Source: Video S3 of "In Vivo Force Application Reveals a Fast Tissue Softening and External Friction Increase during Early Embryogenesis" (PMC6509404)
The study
The authors place a single 4.5 µm magnetic bead in one cell of a living Drosophila embryo, pull on it with an electromagnet, and use the movement of the bead and the surrounding tissue to estimate tissue mechanics during cellularization, when membranes extend inward between the nuclei of the blastoderm.

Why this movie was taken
It repeats the pulling test in embryos injected with cytoskeletal drugs. Top row: Y-27632 (rho-kinase inhibitor, used to affect actomyosin contractility); bottom row: Colcemid (used to affect microtubules). Left column: early cellularization; right column: late cellularization. Green: Resille-GFP, outlining the cells; magenta: the bead. A purple arrow marks when a force of about 115 pN is applied; force steps last 65 s. Methods give spinning-disk stacks of 4-5 sections, 1 µm apart, every 5 s; no clock is printed, and playback timing is not stated. Scale bars 10 µm.

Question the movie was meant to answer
How do the bead and surrounding cells move during and after the pull, and does this differ between stages and between drug treatments?

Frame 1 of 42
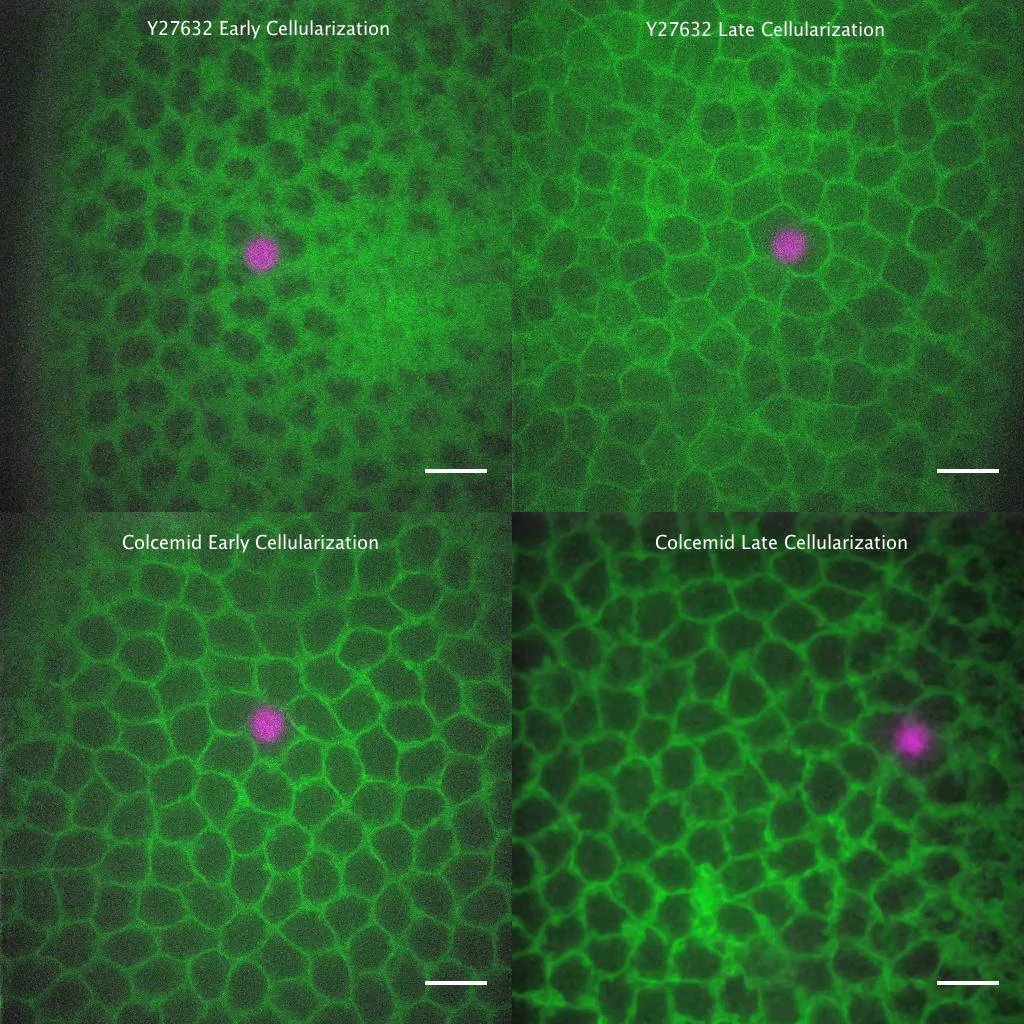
The Drosophila blastoderm is turning one shared cytoplasm into an epithelium: plasma membrane grows inward between the cortical nuclei, and each forming cell stays open to the yolk below until its base closes. From other work, actomyosin at the advancing furrow tips links neighbours into a contractile network (PMC4958320), while microtubules cage each nucleus and support membrane delivery. A bead more than half as wide as a typical cell (4.5 against about 7–8 µm) must push on cytoplasm, nucleus and lateral membranes, so the pull will test which of these resist, which spring back, and how far the load spreads to neighbours. Y-27632 should weaken myosin II activation through rho-kinase (PMC3069073); Colcemid should remove microtubules.

No force arrow is shown, so this is the resting state. In the early Y-27632 embryo, Resille-GFP is a broad haze around dark cell bodies. Early blastoderm cells elsewhere carry abundant apical membrane protrusions that are resorbed as cellularization ends (PMC3753550), so the haze is probably folded apical membrane and does not show that furrows are missing deeper down. The late Y-27632 embryo has thin, continuous borders around its cells. The early Colcemid embryo already has a connected polygonal mesh, and the late one has thicker borders with local membrane-rich clumps, perhaps apical folds that have persisted. All four tissues still partition their cells, but the two early embryos may differ in depth or progress, which limits direct comparison.

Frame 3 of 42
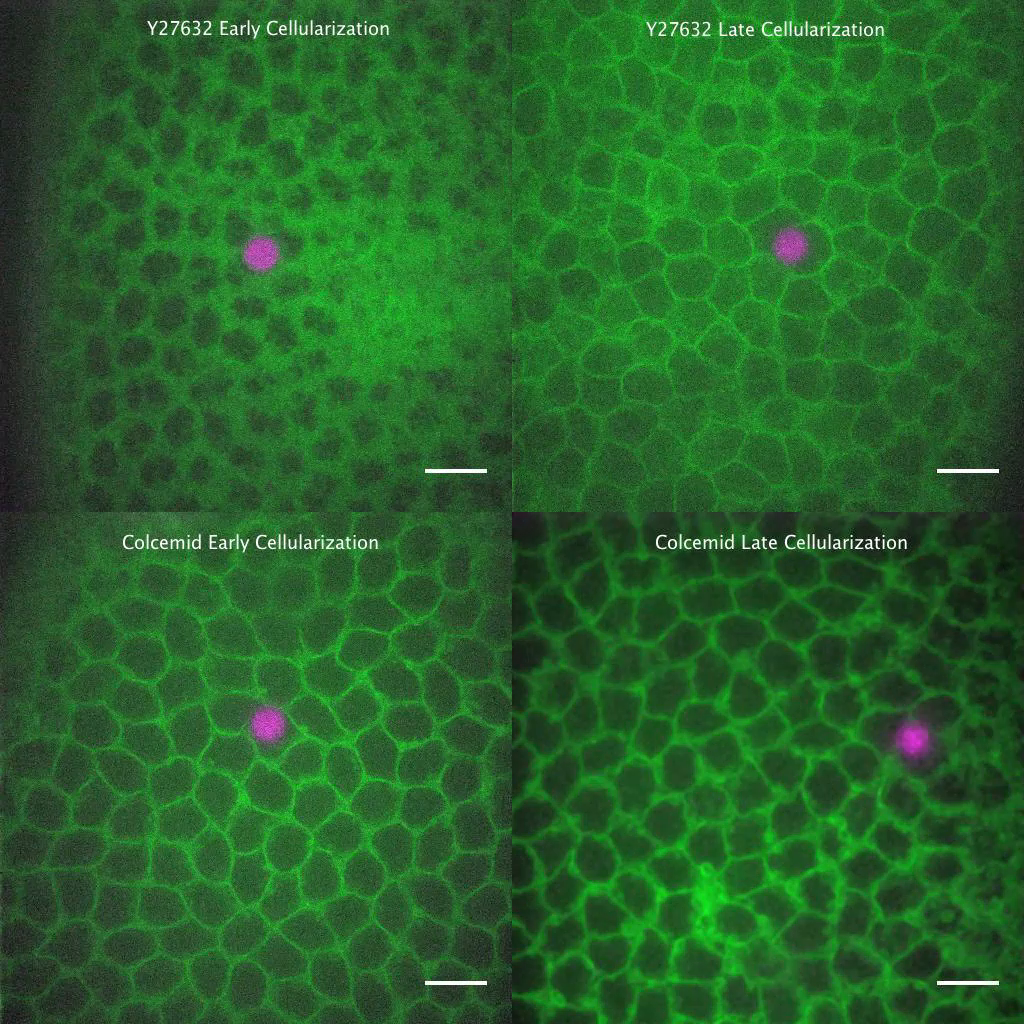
All four tissues remain at rest before the pull: no force arrow has appeared, each bead stays within about 0.2 µm of its starting place, and the cells around it keep the same neighbours and outlines. At this scale, neither cytoplasmic flow nor residual contractility is visibly carrying the bead, so this interval gives a baseline for judging later displacement.

The still borders cannot tell whether cellularization is continuing. Furrows grow mainly inward, along the viewing axis, and work in other embryos puts their advance at roughly a micrometre or less per minute. If frames are 5 s apart, too little membrane would be added over this interval to alter the pattern in this plane. In the Colcemid embryos growth may really have stalled, because removing microtubules is reported to stop cellularization and leave cells short (PMC10584372). A 'late' Colcemid cell may therefore be late in age but not in height. The membrane-rich clumps in the late Colcemid embryo also persist, so they are probably stable accumulations or folds rather than short-lived ruffles. Rest alone cannot show how either drug has changed stiffness; that needs the load.

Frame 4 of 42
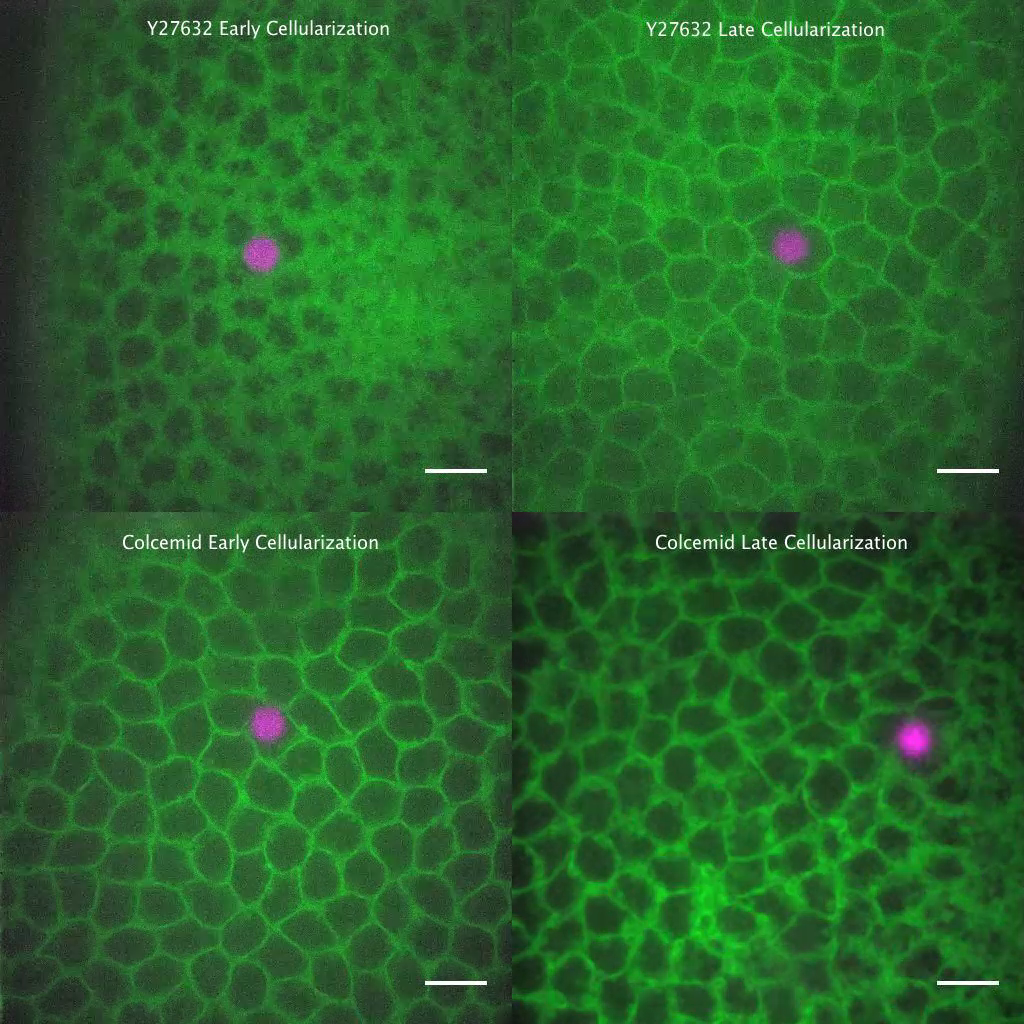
All four tissues are still at rest: no force arrow has appeared, the beads keep their lateral positions, and the surrounding cells keep their neighbours. With myosin activation or microtubules impaired, the cells still hold these large particles in place on this short timescale, though without a load this says nothing about how stiff they are.

The only notable difference is in the late Colcemid embryo, where the bead looks brighter and more compact, many borders look broader, and narrow dark profiles stand out beside the bead's cell. Cell centres across the field have not moved, so the cells are not contracting or rearranging. Because bead and membranes change together, a slightly different optical depth through uneven, folded lateral membranes is the likeliest cause; a small inward or outward movement of the tissue itself cannot be excluded. Bead brightness and border thickness should therefore not be read as mechanical responses here; sideways displacement after the pull is the safer measure.

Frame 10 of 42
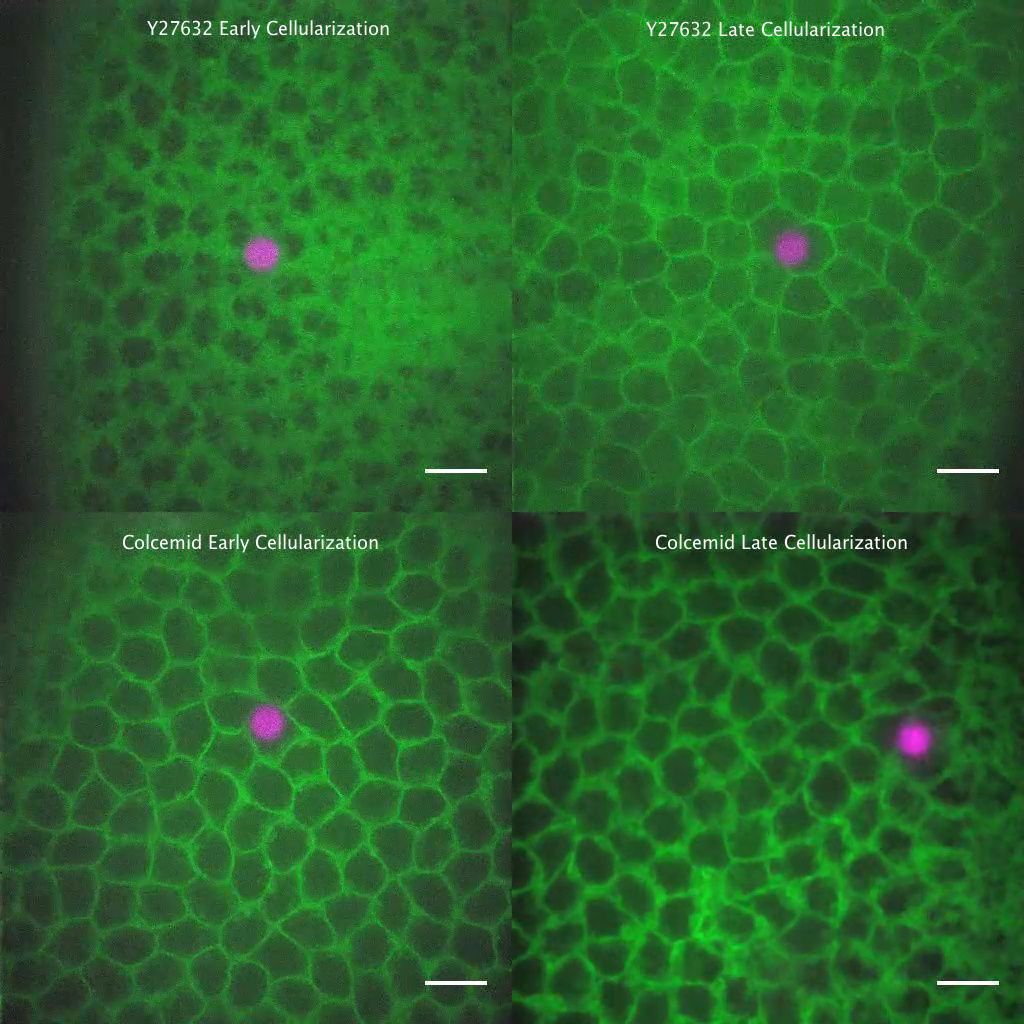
All four tissues are still in their unloaded state: no force arrow has appeared, and the cells hold their neighbours and their beads. Over six frame intervals, about 30 s if each is 5 s, three beads stay essentially in place. The late Y-27632 bead creeps by about 0.3 µm, while nearby borders shift slightly in outline. With rho-kinase inhibited, this could be slow local relaxation or cytoplasmic drift, but a small change in tissue depth would look similar, so it is not a mechanical response.

The early Y-27632 embryo still shows a broad Resille-GFP haze around dark areas, with no clear new borders emerging. In the late Colcemid embryo, the membrane clumps and the dark profiles beside the bead's cell persist. Its bead stays as bright and compact as it became before this interval, without sideways movement, which fits a lasting change in depth rather than a passing flicker; the cells around it also drift by roughly 0.2 µm. The longer baseline means any quick displacement beyond half a micrometre after the arrow would stand out from drift.

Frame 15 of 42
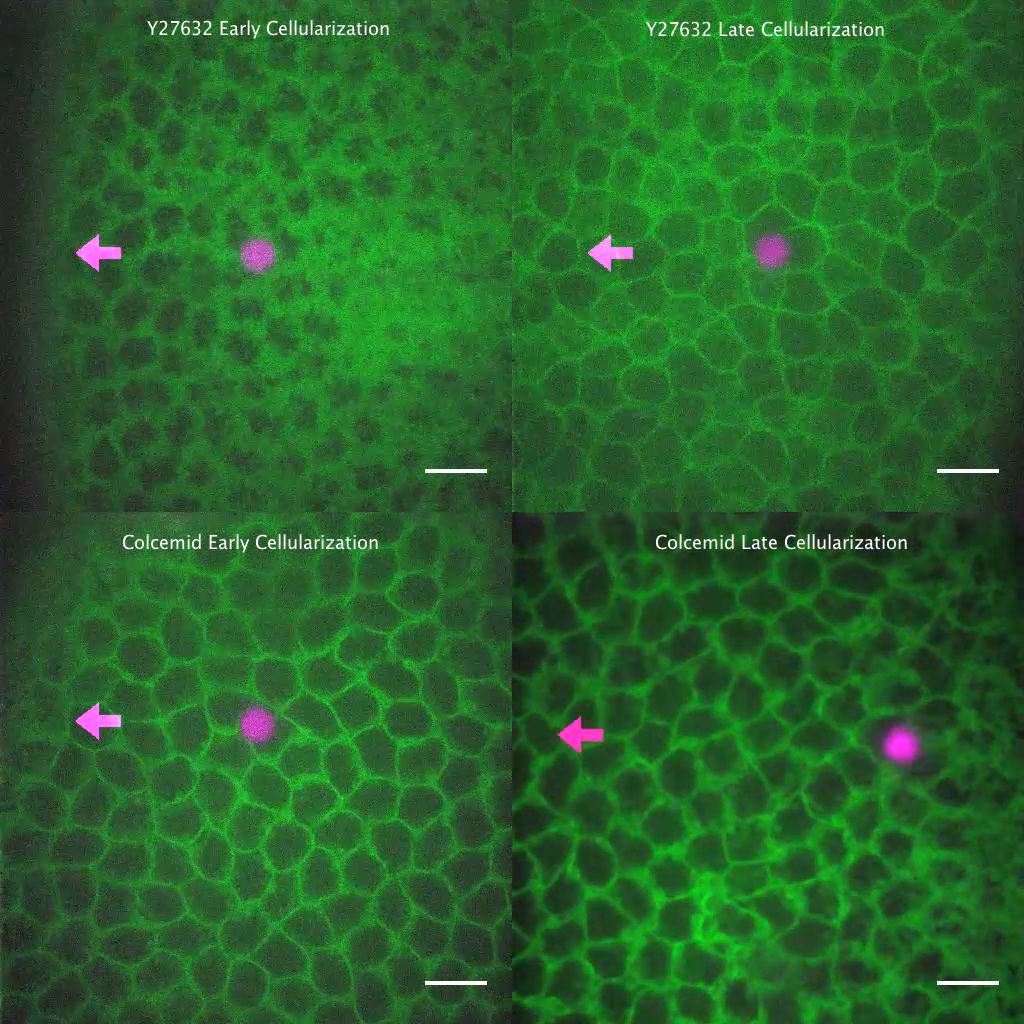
The pull has begun, and all four cells let their beads move toward the magnet, at rates that depend on the embryo. The arrow appears at frame 13. By now the bead has moved about 3 µm in the late Y-27632 embryo, 2 µm in late Colcemid, 1.7 µm in early Colcemid, and 0.7–0.8 µm in early Y-27632, which is only modestly above its baseline drift. No bead jumps and stops. Each keeps advancing, as expected if an elastic network yields while cytoplasm flows around the particle.

The load already reaches neighbours. In the late Y-27632 embryo, borders next to the bead change shape, cells within two rows follow by about 0.4 µm, and cells further out begin to shift the same way by 0.2–0.3 µm. In the other three embryos the adjacent cells move only about 0.2 µm. The late Colcemid bead also veers about half a micrometre off the pull axis relative to the cells around it, perhaps deflected by a nucleus or lateral membrane.

The later embryo yields much more under Y-27632, so full rho-kinase activity does not seem necessary for this difference. Under Colcemid the two stages are so far nearly alike, so microtubules could contribute to it. These are single embryos, and elastic stretch cannot be separated from flow until release.

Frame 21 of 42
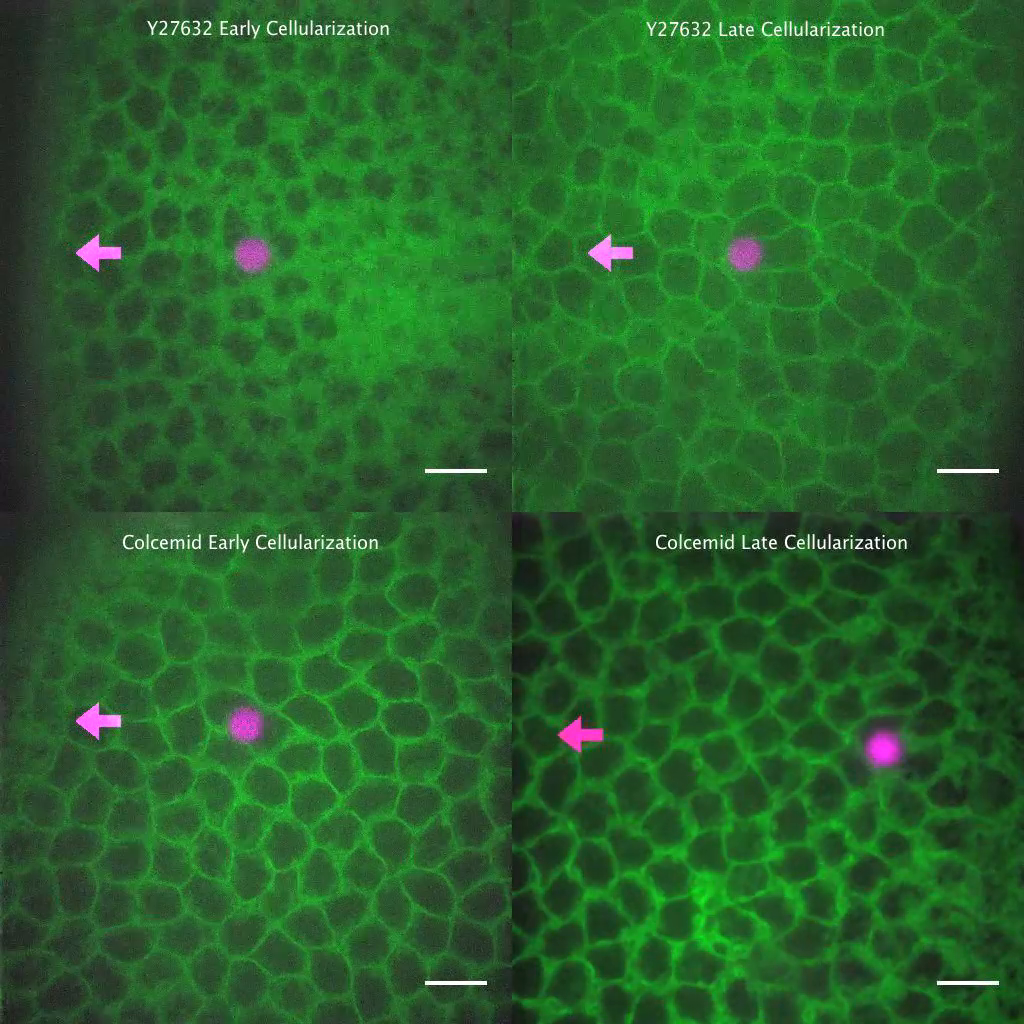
The cells are still yielding under sustained load, now more slowly. Since the previous note, the late Y-27632 bead has advanced about 4 µm, late Colcemid 3 µm, early Colcemid 2 µm and early Y-27632 1 µm. Movement per frame has dropped below its initial pace but shows no clear plateau. That fits elastic structures taking up load early while cytoplasm or the cortical network continues to flow or remodel.

In the late Y-27632 embryo, total travel is now over 7 µm, roughly a cell width. Borders trail behind the bead along the pull axis, so the cell's lateral membranes are probably being stretched with it. The strain also spreads well beyond that cell: neighbours within two rows have followed the bead by about 1.4 µm, cells two to three rows out by 1 µm, and cells more than 25 µm away by 0.7 µm, all since the pull began. The cells are thus mechanically coupled across the field even with rho-kinase inhibited. In the other three embryos adjacent cells follow by only about 0.5–0.6 µm. Beyond them movement falls to 0.3 µm in early Colcemid, 0.2 µm or less in early Y-27632, and almost nothing in late Colcemid.

Displacement still ranks late above early with either drug. The early Y-27632 bead has now clearly exceeded its baseline drift. Its surrounding membrane pattern looks slightly sharper, but furrow growth and focus cannot be distinguished.

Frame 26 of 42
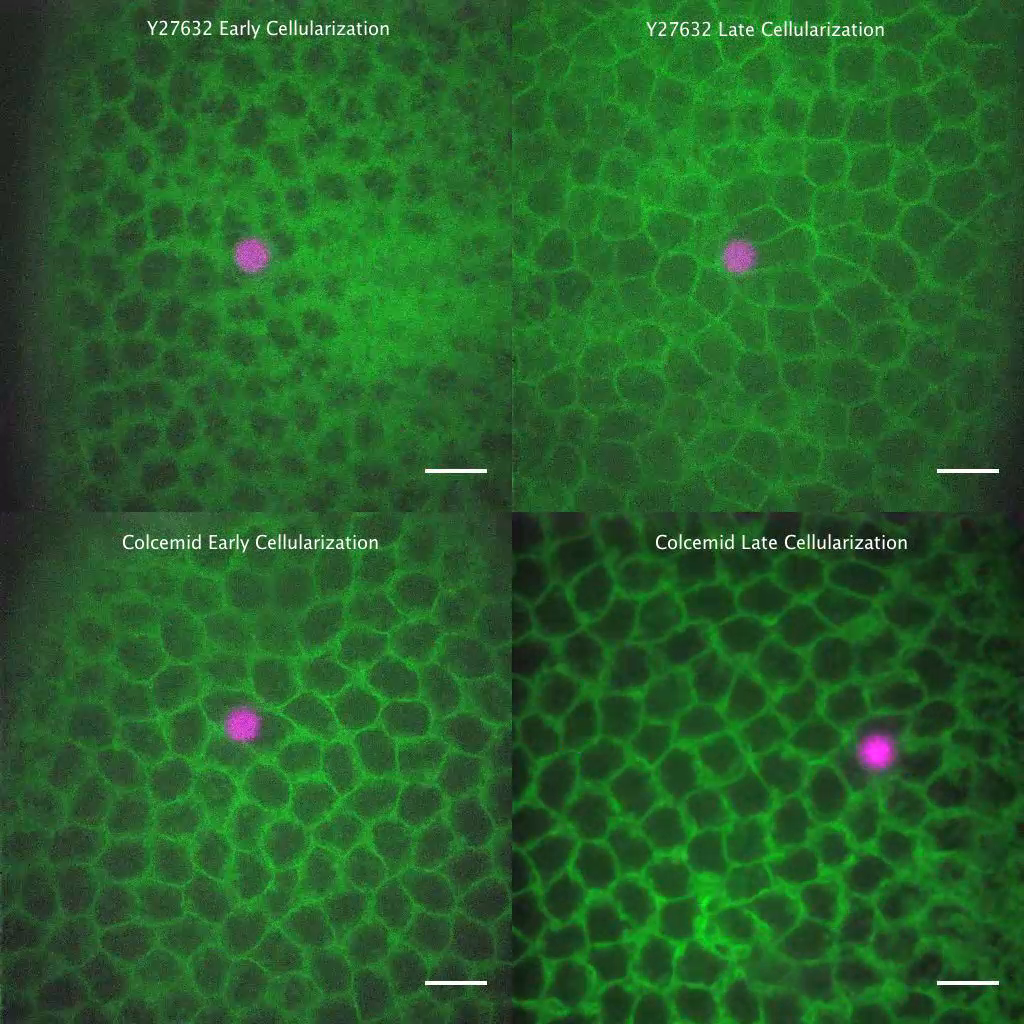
The cells have just lost their load, and the first sign of stored elastic energy appears. The arrow is gone at frame 26, after 13 frames; a 65 s step would therefore match 5 s per frame. Before release, the late Y-27632 bead advanced nearly 2 µm more, late Colcemid about 1 µm, early Colcemid roughly 0.7 µm and early Y-27632 only 0.3 µm. Each of these is about the same share, 15–18%, of that bead's own total, so all four cells were still creeping in similar fashion. Early Y-27632 cells yield less, but they had not reached a firmer elastic stop than the others.

In the first frame after release, the late Y-27632 bead springs back about 0.8 µm, a small part of its roughly 9 µm travel. Borders still converge behind it, so stretched membrane and its cortex could supply this recoil even with rho-kinase inhibited. Early Colcemid recoils perhaps 0.3 µm; the other two show little or no return yet. Displacement not recovered so far may reflect flow or remodelling, or elastic recoil slowed by viscous cytoplasm. In late Y-27632 the pull had also drawn adjacent cells nearly 2 µm and cells over 25 µm away by 0.9 µm. They keep their neighbours and have barely begun to return, so the sheet was strained as a connected tissue without cells changing places.

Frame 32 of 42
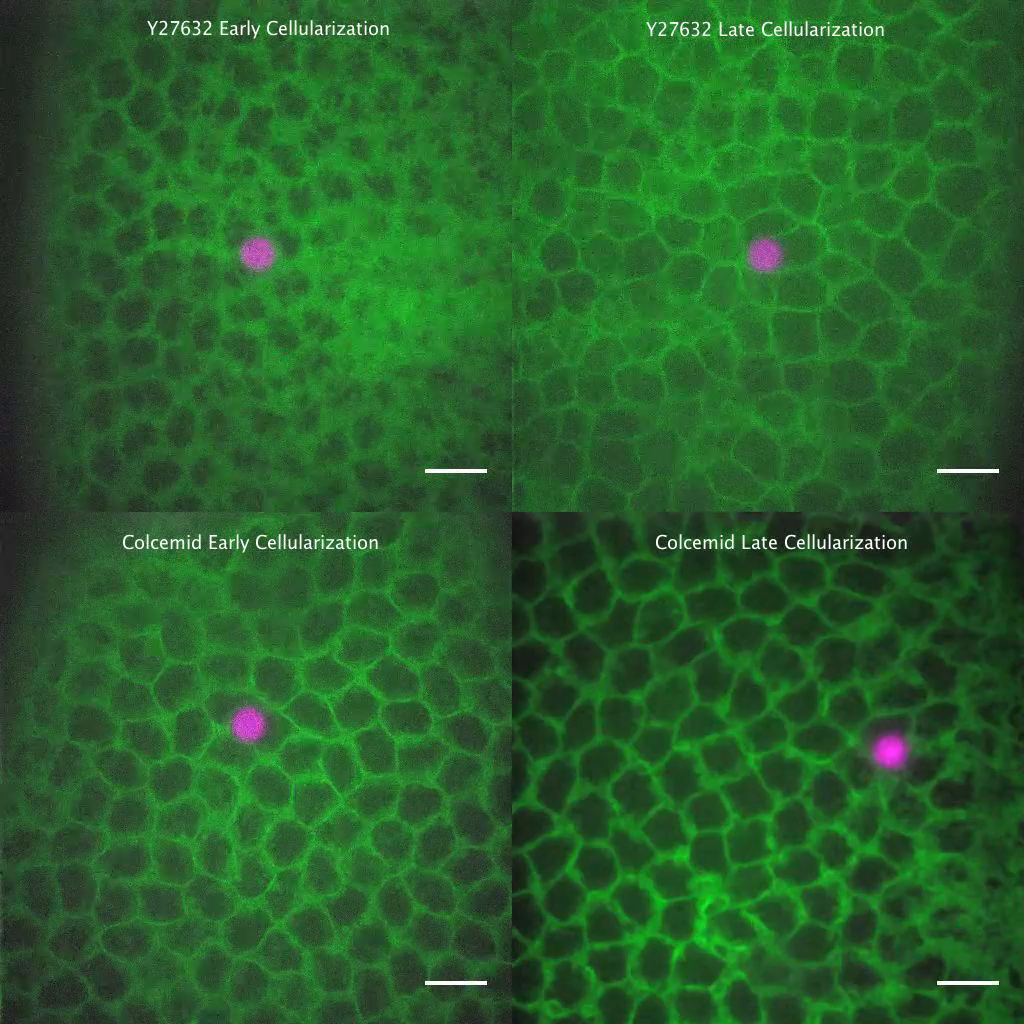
The unloaded cells are now pushing their beads back, so part of the earlier displacement was stored elastically. Since the previous note, the late Y-27632 bead has returned about 4 µm, late Colcemid 2.2 µm, and each early bead roughly 1 µm. Including the first rebound, recovery is somewhat over half in both Y-27632 embryos, just over a third in late Colcemid and nearly 30% in early Colcemid, so the early Y-27632 and late Colcemid recoil was delayed rather than absent.

Return is gradual and slows in all four, as expected when a relaxing elastic structure works against viscous cytoplasm; early Y-27632 has slowed most. In late Y-27632, the drawn-out borders behind the bead become less stretched, and the cells around it come back too: adjacent ones by about 0.8 µm and more distant ones by 0.3–0.7 µm. Their return with the load removed confirms that the pull, not drift, had displaced them, and that the surrounding tissue also stores strain. Membrane and its underlying actin could supply this spring passively: neither full rho-kinase activity nor intact microtubules seems essential for recoil, assuming both drugs worked. In late Colcemid, cells the pull had hardly moved now drift about 0.4 µm in the recoil direction, so tissue flow carries part of that bead's return. Recovery is unfinished, so permanent flow cannot yet be judged.

